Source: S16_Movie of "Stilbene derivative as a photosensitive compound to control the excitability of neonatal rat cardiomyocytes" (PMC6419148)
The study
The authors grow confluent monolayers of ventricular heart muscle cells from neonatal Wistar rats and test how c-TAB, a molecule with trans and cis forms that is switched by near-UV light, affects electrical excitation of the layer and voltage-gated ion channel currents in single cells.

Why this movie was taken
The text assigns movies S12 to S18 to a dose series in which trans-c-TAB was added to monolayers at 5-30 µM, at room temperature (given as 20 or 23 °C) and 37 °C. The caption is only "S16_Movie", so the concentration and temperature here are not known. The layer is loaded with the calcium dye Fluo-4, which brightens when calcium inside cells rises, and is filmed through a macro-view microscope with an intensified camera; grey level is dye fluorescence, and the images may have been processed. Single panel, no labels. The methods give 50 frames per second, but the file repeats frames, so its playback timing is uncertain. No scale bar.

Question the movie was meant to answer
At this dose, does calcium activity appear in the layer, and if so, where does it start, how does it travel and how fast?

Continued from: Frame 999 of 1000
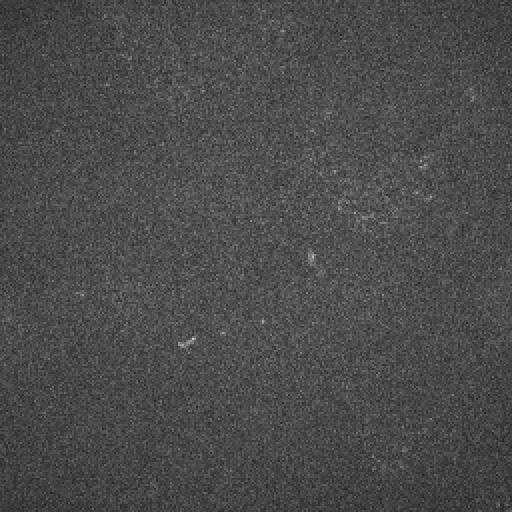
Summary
Neonatal rat ventricular myocytes in this sheet pass excitation through gap junctions. In such cells, sodium and L-type calcium currents trigger sarcoplasmic reticulum release, so Fluo-4 brightens until SERCA and the sodium-calcium exchanger clear the calcium.

The layer was already active at frame 1, with the end of an earlier wave at upper left and left of centre. Five waves then started at the right margin, by about frames 25, 221, 429, 633 and 841, about 204 frames apart (about 4 s if every file frame is a camera frame at 50 per second; less if frames are repeated). Each began as an expanding half-ring, but they reached different depths. The first, third and fourth filled the whole right-of-centre band. The second and fifth lost their upper limb there; the fifth's missed cells fired about 50 frames late, from an upper-right detour (frames 967-985). The first and fourth crossed to the left. The second died near the centre by about 425 and the third by about 650. The fifth was unfinished. Separate fronts entered at the upper edge every cycle and at the lower edge in the first, second and fourth. A sudden lightening of the whole field at about frames 579-587 is probably an imaging change.

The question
Calcium activity clearly appears. It is first seen to start at the right margin (frames 15-25), as an arc widening around a point at or just beyond that margin, with other entries at the upper right, upper edge and lower edge. It travels inward and leftward at about 15% of the field width per 50 frames, similarly in all five waves. No scale and uncertain timing prevent an absolute speed. Movies S12-S14, S15 and S17 show the same fixed bright structures, so they are almost certainly the same layer. In S12-S14 waves recur every 56-70 frames and move about three times faster; in S15 and S17 they recur about every 230 frames. This layer is thus slower and less excitable here than in S12-S14. This fits trans-c-TAB dose, but their doses, temperatures and order are unknown, so the cause is unproven.

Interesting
First, some cells skip beats while the source keeps time. The upper right-of-centre cells missed the second wave and fired late in the fifth, and the left part fired only in the first and fourth, about 610 frames apart. I am confident of the missing calcium; failed conduction near the limit of recovery is the likely cause. In the related compound azoTAB, the trans form lowers sodium and calcium currents and the calculated safety factor (PMC4807758). Voltage mapping with pacing at longer intervals would test this: with enough rest every wave should cross.

Second, the lower-right hook (frames 561, 779 and 961) looks like re-entry but probably is not. Its cells fire only once per wave, it fades near cells that fired 40-50 frames before, and a direct return to the right margin in time would need at least five times the measured speed. In other such cultures most spontaneous activity has restricted origin sites, though re-entry also occurs (PMC4452796). A wider view, or pacing to test resetting and entrainment, could exclude a loop outside the field.

Third, upper-edge fronts enter 114-138 frames after each right-margin start, even when the upper right-of-centre tissue fails. One source may reach both places by a path above the view. I am confident of the timing, less so of the path. Wider mapping, then a cut across one route, could test it.

